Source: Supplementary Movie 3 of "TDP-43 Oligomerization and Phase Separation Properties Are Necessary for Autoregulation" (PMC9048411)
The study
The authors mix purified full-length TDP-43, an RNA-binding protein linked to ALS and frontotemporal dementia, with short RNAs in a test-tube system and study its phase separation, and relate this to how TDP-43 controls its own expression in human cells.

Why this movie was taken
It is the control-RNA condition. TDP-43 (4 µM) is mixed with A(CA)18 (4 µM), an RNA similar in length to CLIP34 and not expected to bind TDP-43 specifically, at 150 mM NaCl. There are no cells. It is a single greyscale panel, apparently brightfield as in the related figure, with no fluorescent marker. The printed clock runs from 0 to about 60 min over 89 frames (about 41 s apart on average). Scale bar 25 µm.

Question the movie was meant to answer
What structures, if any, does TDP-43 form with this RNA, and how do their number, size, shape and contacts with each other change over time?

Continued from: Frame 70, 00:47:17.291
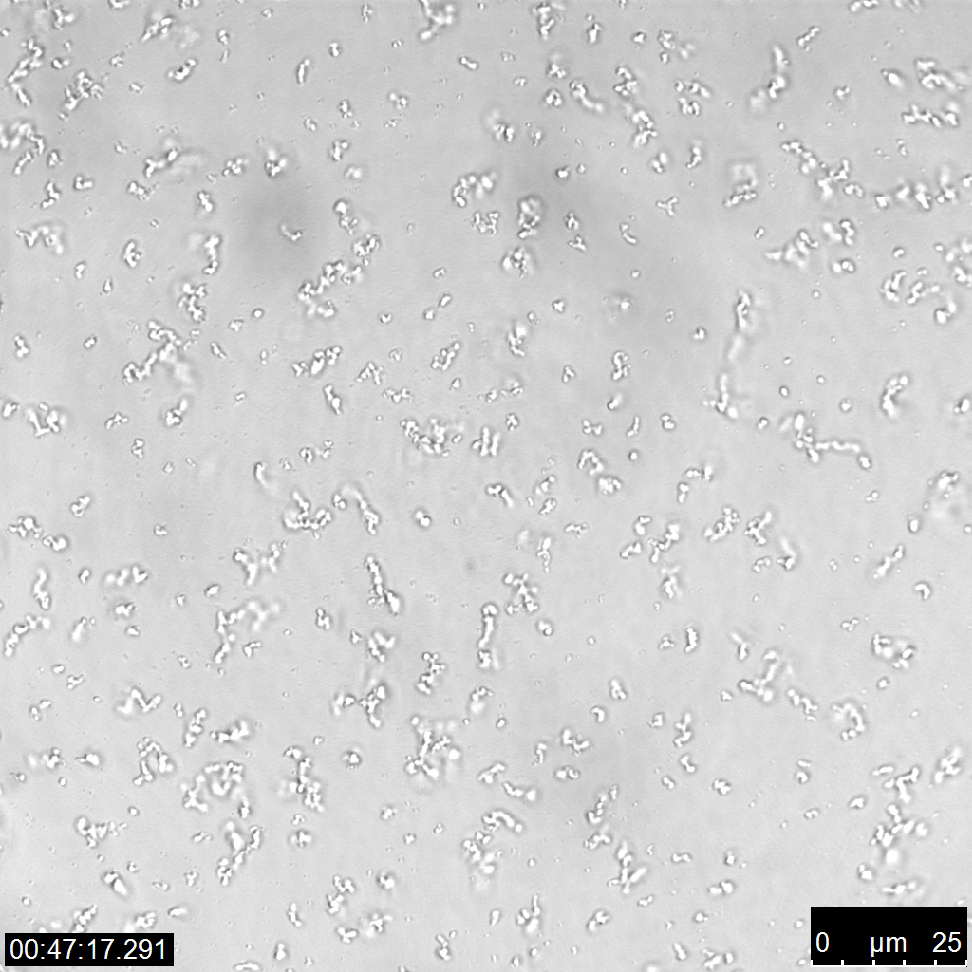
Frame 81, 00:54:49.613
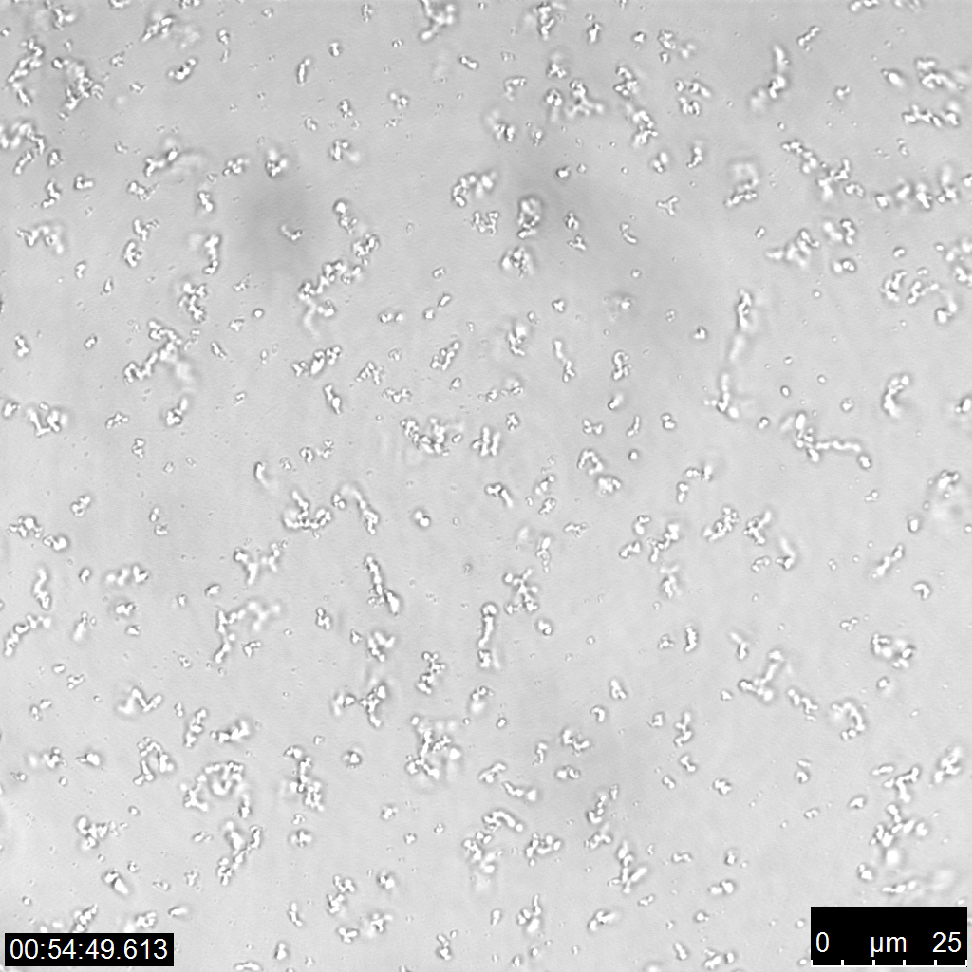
TDP-43 delivery is still slow, with roughly fifteen visible additions in seven and a half minutes, most of them on or close to residents as the glass grows crowded. The largest is a branched cluster about 7 µm across that hovers at 48:39, lands by 49:20 and turns over a small resident in the next step. The long diagonal chain gains a thin, blurred arm about 5 µm long by 52:05. It keeps this arm to the end, so the piece is probably attached but partly raised. A curved resident gains a branched cluster at its side, and a hovering piece disappears as the small resident above it widens, most likely by capture.

In the last two minutes a blurred piece passes a small resident and comes down against its other side, leaving a chain about 7 µm long. Sizeable assemblies therefore still reach the surface late, while smaller pieces land alone. One fresh blurred mass shows that supply persists.

The 20 µm bridge has lasted about 35 minutes without visible shortening, and most older branches and gaps are unchanged. Growth therefore remains accretion of slowly relaxing, probably gel-like pieces, although glass adhesion may help hold their shapes.

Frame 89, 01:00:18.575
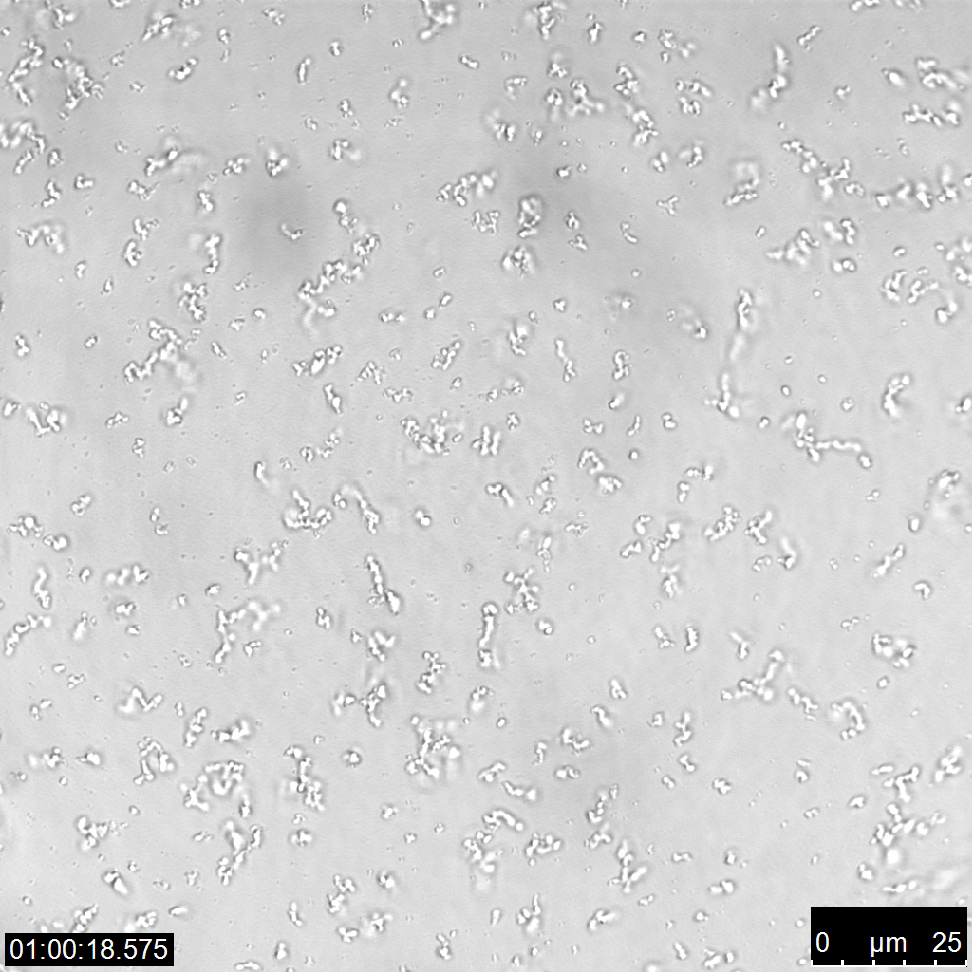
TDP-43 assemblies are still trickling in and being captured at one hour. At 59:37, two pieces hover within about 5–8 µm of residents. By the next view both are gone, while one resident has lengthened and a branched one appears joined to a small neighbour by new material. The implied shifts run the same way, so flow probably carried the pieces into contact. A curved resident elsewhere gains a side extension, and another acquires a blurred neighbour whose contact is uncertain. Several other hovering masses appear and leave, so the suspended supply is not exhausted.

The 20 µm bridge has lasted about 40 minutes without visible shortening, and nearly all older branches and gaps persist. With A(CA)18 present, TDP-43 therefore ends as many separate, beaded islands built by collision and sticking, rather than as coalescing drops. The no-RNA companion movie ends in much the same state, whereas the CLIP34 movie shows mostly rounded drops, so A(CA)18 does not visibly reproduce the CLIP34 effect. Since the CLIP34 drops also lie on glass, very slowly relaxing, probably gel-like contacts explain the islands best, though adhesion may help.

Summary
TDP-43 had demixed before clock zero, when it appears as many particles near or below 1 µm and scattered beaded clusters. Its disordered C-terminal region and N-terminal self-association are known from other work to drive condensation (PMC8523171, PMC5830921); this movie shows only how the resulting particles assemble. They probably stick on contact in solution, then settle as ready-made chains and branched clusters. From the first two minutes, arrivals also attach to residents, some carried by apparent bulk flow, giving structures of about 8–18 µm by 7–11 minutes. By 16 minutes the surface is crowded with separate islands, and around 19 minutes incoming material appears to bridge two chains into a slender assembly about 20 µm long. Visible additions fall from about 20–25 per minute early to 2–4 per minute after 26 minutes, but continue to the end. Most branches, gaps and the bridge persist without visible rounding, so the contacts are probably gel-like or relax very slowly, although glass adhesion may help preserve them.

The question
The movie answers most of this. It clearly shows that TDP-43 forms beaded, branched clusters rather than large round drops. Comparing 0:00, 8:54 and 16:26 shows more and larger clusters; 33:34 and 1:00:18 show slower additions and persistent shapes. Contacts accumulate by sticking without evident fusion, yet no field-wide network forms. Number is answered less well, because the rise on the glass mostly reflects sedimentation and overlapping pieces may not touch. The first assembly steps are missed. The companion movies supply the comparison: without RNA, TDP-43 forms similar beaded islands, with similar final coverage and a similar slowdown near 20 minutes; with CLIP34 it forms mostly rounded drops, some of which fuse. So A(CA)18 resembles no RNA, as expected if specific binding is what fluidises the condensates. One field per condition cannot exclude a small effect, and because these two movies look alike, the frames cannot confirm the label or show whether RNA enters the clusters.

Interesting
First, beads stay distinct at roughly 1 µm while clusters grow. TDP-43 particles may fuse early, then stiffen before meeting. I am fairly confident fusion is arrested, but early fusion is a guess. Filming from mixing, with FRAP and optical-trap fusion at successive ages, would test it.

Second, glass alone does not explain the frozen shapes. In the CLIP34 movie, several joined drops resting on glass round up over roughly 8–20 minutes, while the bridge here keeps its shape for 40. Some clusters here also turn as units (11:39, 18:30), and a tilted row holds its pose (8:54), so bead-to-bead bonds may be stronger than adhesion. My confidence is moderate, because a few CLIP34 pairs stay peanut-shaped on the glass, and tilting and blur hide small changes. Passivated glass, 3D imaging and controlled shear would test this.

Third, arrivals stay near 4 µm in median extent for 40 minutes, then shrink to about 3 µm by the last five, although 6–7 µm assemblies still land at 41 and 49 minutes. Larger clusters may settle first while some keep growing in suspension. My confidence is low, since late arrivals are few and flow also affects delivery. Imaging through the chamber depth and repeating in a density-matched or gently rotated sample would separate settling from growth.

